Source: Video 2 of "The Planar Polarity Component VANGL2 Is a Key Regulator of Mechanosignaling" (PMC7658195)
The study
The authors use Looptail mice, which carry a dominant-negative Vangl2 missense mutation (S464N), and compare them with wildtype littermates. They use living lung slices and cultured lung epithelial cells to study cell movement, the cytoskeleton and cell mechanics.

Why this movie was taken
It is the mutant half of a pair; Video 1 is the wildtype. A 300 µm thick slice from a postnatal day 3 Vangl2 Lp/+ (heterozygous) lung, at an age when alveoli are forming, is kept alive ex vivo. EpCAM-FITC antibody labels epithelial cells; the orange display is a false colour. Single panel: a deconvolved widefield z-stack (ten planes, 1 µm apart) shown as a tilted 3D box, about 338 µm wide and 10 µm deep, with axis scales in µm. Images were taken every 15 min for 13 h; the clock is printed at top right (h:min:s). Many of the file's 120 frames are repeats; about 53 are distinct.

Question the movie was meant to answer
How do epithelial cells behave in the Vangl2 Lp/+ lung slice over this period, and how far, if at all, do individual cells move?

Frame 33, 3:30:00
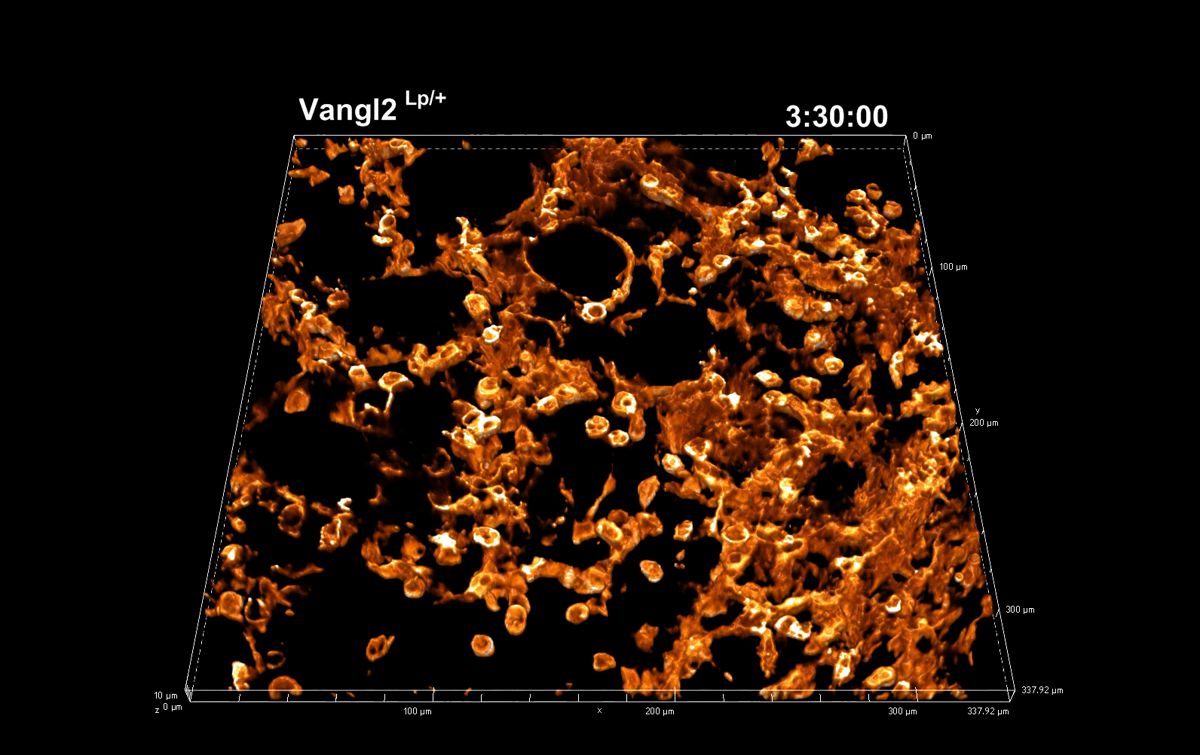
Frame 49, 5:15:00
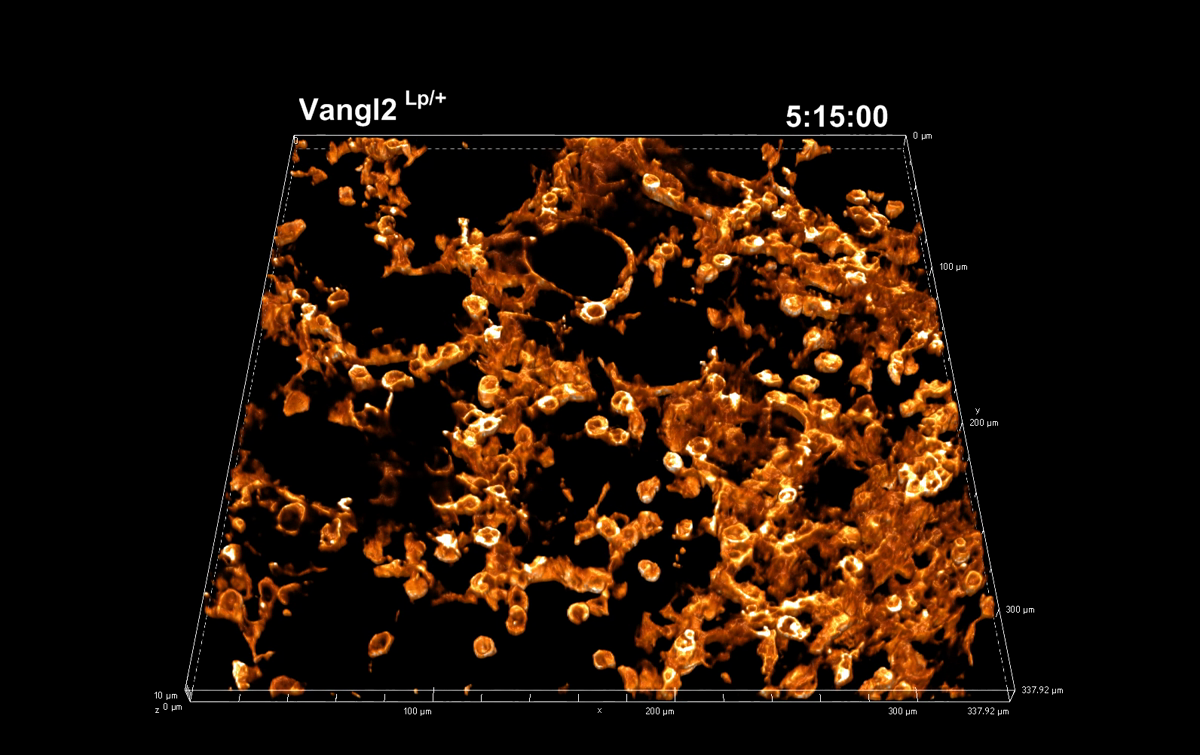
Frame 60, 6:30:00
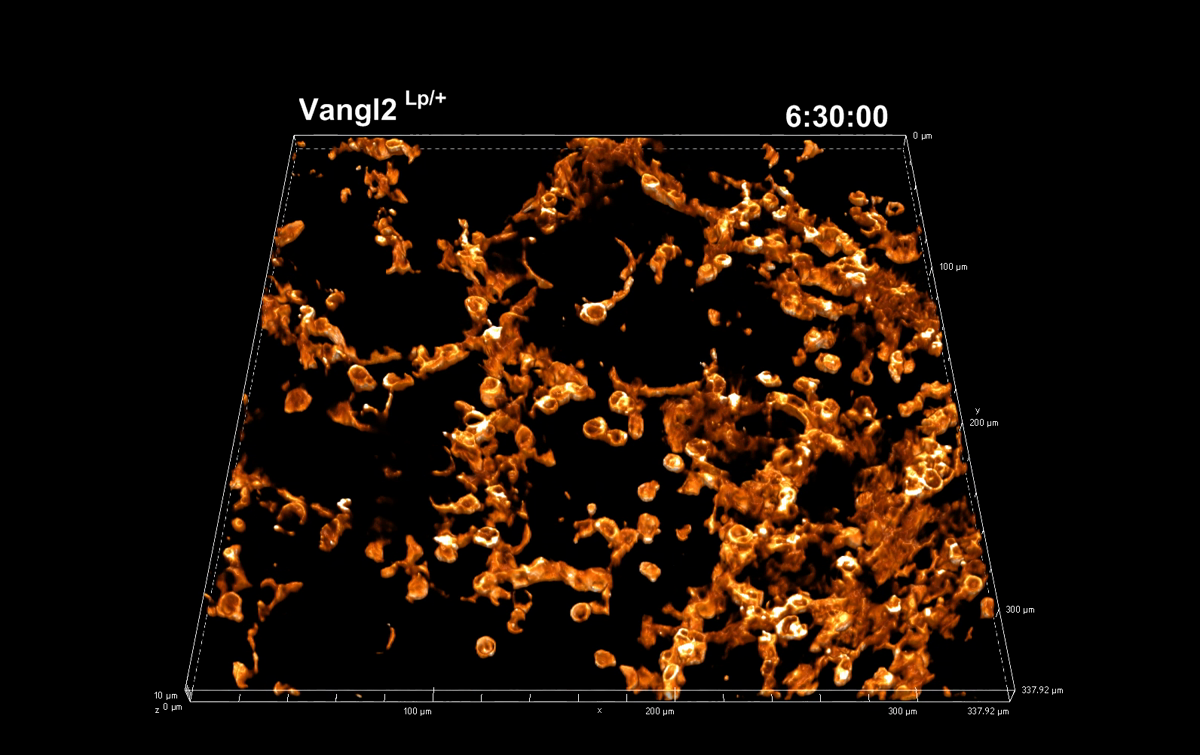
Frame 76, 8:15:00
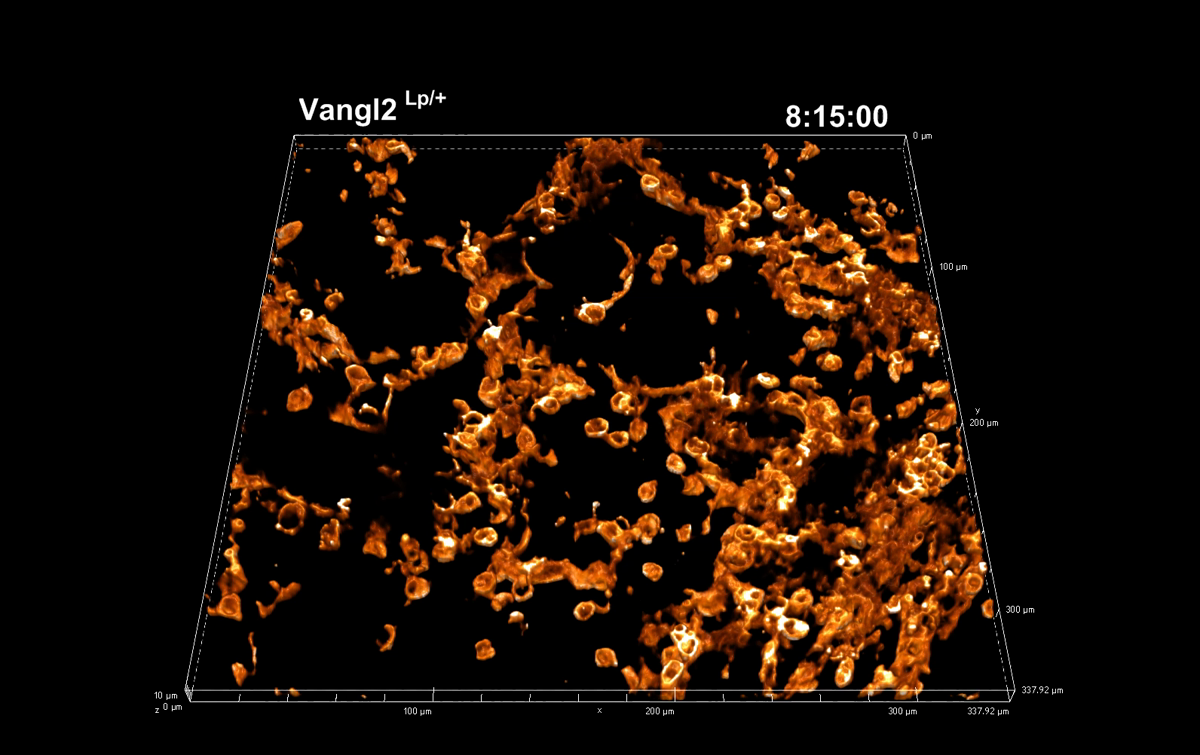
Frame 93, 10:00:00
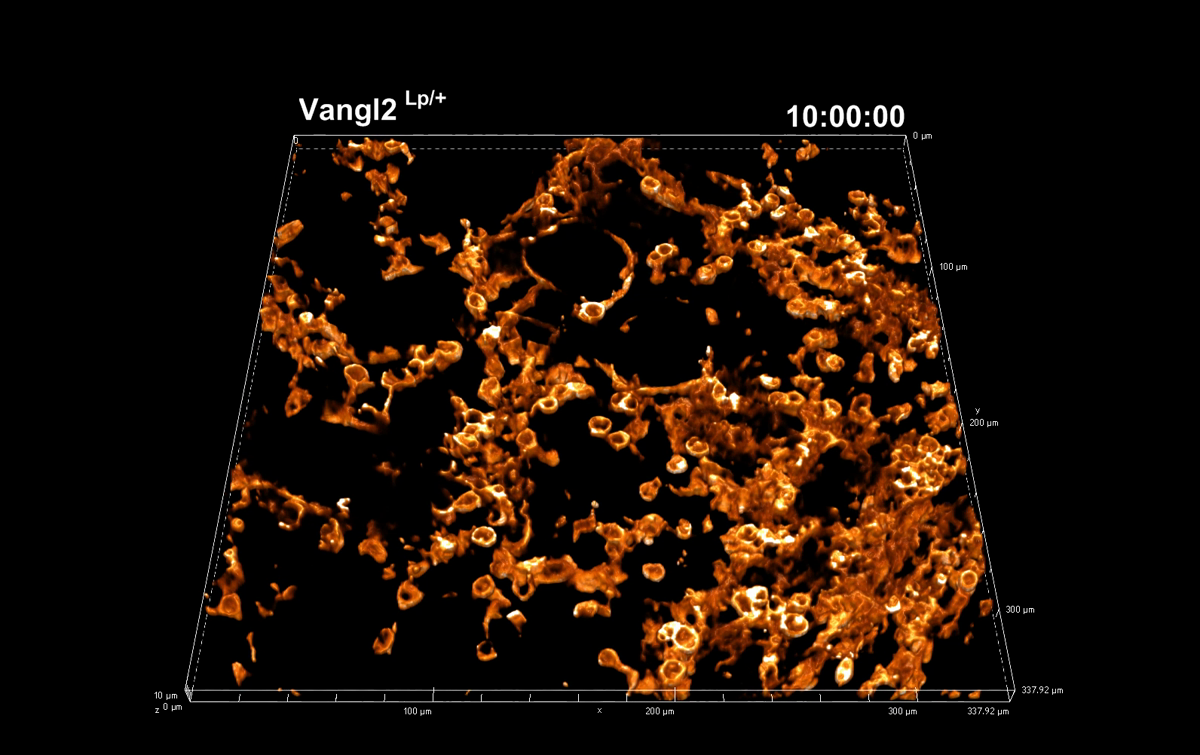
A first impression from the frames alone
Rounded cell outlines emerge and widen largely one way while thin epithelium comes and goes reversibly. Frames: small rings about 5 µm wide near 2:30-3:15 become tightly packed outlines of roughly 9-10 µm by about 6:30. Other rounded profiles become prominent along the outer edge and front margin, and many remain to 13:00. Thin sheets in the same wall thin at 6:30, return near 9:45, thin again and partly return. At 9:45 the wall does not go back to its early appearance of sheets with few rings, although the compact cluster itself later loses some outlines. Inference: a single reversible focus shift does not easily explain both behaviours. Slow one-way tilt plus faster focus wobble could. So could real rounding, swelling or clustering of epithelial cells, perhaps through loss of adhesion or stress ex vivo.

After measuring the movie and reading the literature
Cell outlines probably widen by shifting through focus
In a living slice of newborn mutant mouse lung, a few round cell outlines open and widen over hours in one corner, most likely because already-round cells slide through the thin imaged layer rather than change shape, though this could not be tested inside the packed group itself.

Untested first: outer cell size could not be measured inside the packed cluster that started this question, and the movie has no depth reference. What follows is seen in other cells and inferred for the cluster.

Seen. Small rings appear in the back cluster near 3 h and wide packed outlines by about 6 h; others follow at the front margin and outer edge. Of four fitted cells, two widen (4.0 to 9.5 µm; 4.0 to 8.0 µm), one stays at 6-7 µm once open, and one could not be followed early. Some outlines are later lost, so the change is only partly one-way.

Seen. The sheets thin together in all four quadrants at 6.25, 6.5 and 10.25 h, with a brief return near 9.5-9.75 h. This is a whole-field event. Over hours, ring counts rise modestly front right and fall by more than half in the other three quadrants.

Best reading: the front of the slice shifts in depth relative to the rest and already-round cells are cut nearer their widest part, with a faster whole-field change on top (about 65%). In a census of 15 isolated cells in both movies, none grew by more than 10% in outer diameter, while five opened a dark centre and two closed. One outer-edge cell shows a small outline inside an already larger body. Displacement on screen has a front-back gradient in the mutant. Near a cell's equator a small wobble hardly alters its outline but can remove a thin sheet (geometry, inference).

Against: displacement shrinks to about 1 µm with finer tracking and its jumps do not match the sheet steps; wildtype shows a comparable sideways gradient; two hand-picked wildtype cells widened in outer diameter too, which the census did not find. None of the 15 cells is in the wall. Real rounding or gathering there stays possible.

The outline widening is not specific to the mutant: outlines open in wildtype as well, though ring number does not rise there.

Figure 1B gives 0 and 13 h stills of both movies and the Methods track xy only; the passages read do not discuss these outlines. Akram 2019 is the nearest paper, describing clustering and airspace hollowing in the same preparation; a deep-stack study saw round cells flatten and not the reverse. What remains is a caution: cell size, number and roundness should not be read from these two movies without depth registration.

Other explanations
Real rounding, swelling or loss of adhesion ex vivo: about 17%. For: packed cluster cannot be tested; outer diameter rose in 2 of 2 chosen wildtype cells. Against: 0 of 15 isolated cells grew; outer-edge ring constant once open; MTT viability equal in the two genotypes at 13 h, which does not exclude local stress.
True epithelial clustering as in Akram 2019: about 13%, may coexist. For: 5.5 events per field in the same preparation. Against: followed outlines open in place; cell gathering was not tracked.
Bleaching, display threshold or per-frame deconvolution scaling as main cause: about 5%. For: wildtype dims and flickers up to 20% between frames; the field-wide steps could be scaling rather than focus. Against: mutant lit median nearly flat.
A single reversible focus shift of the whole field: not sufficient, because quadrants diverge.

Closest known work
PMC6414680 (opened by passages; Akram 2019, same group, same P3 EpCAM-FITC widefield slices) is nearest: clustering, hollowing (a hole growing 0 to 8.5 µm over 19 h) and cell extension. Same: preparation and method, groups of cells, openings over hours. Differs: their openings are airspaces among cells, these are single-cell outlines. What is left as new: only a caution that outline size and number in these two movies change without depth registration.
PMC11949025 (opened by passages): P5 slices, 100-150 µm deep, shapes tracked; round cells flattened, cells flat at the start did not become rounder. It argues against flat-to-round change, at a later age with a genetic label.
PMC11368818 (search hit, not opened): size artefacts in widefield images of microbes.

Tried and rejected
Phase-correlation drift per quadrant gave under 1 µm; template windows at 30 min gave -1.8 to -5.7 µm in the right-hand front rows; at 15 min about -1.2 µm: sizes disagree, front-back sign agrees. Screen-y jumps against area steps: nothing, no positive control, so neither for nor against. First ring detector too permissive (the same call crashed later), tightened. Ring fits lock on to neighbours and those times were not used. Threshold hole size unreliable, replaced by radial profiles and a dark-centre index. Hand-picked and census results for wildtype outer diameter disagree; both are reported. Some census objects of 13-14 µm may be more than one cell.

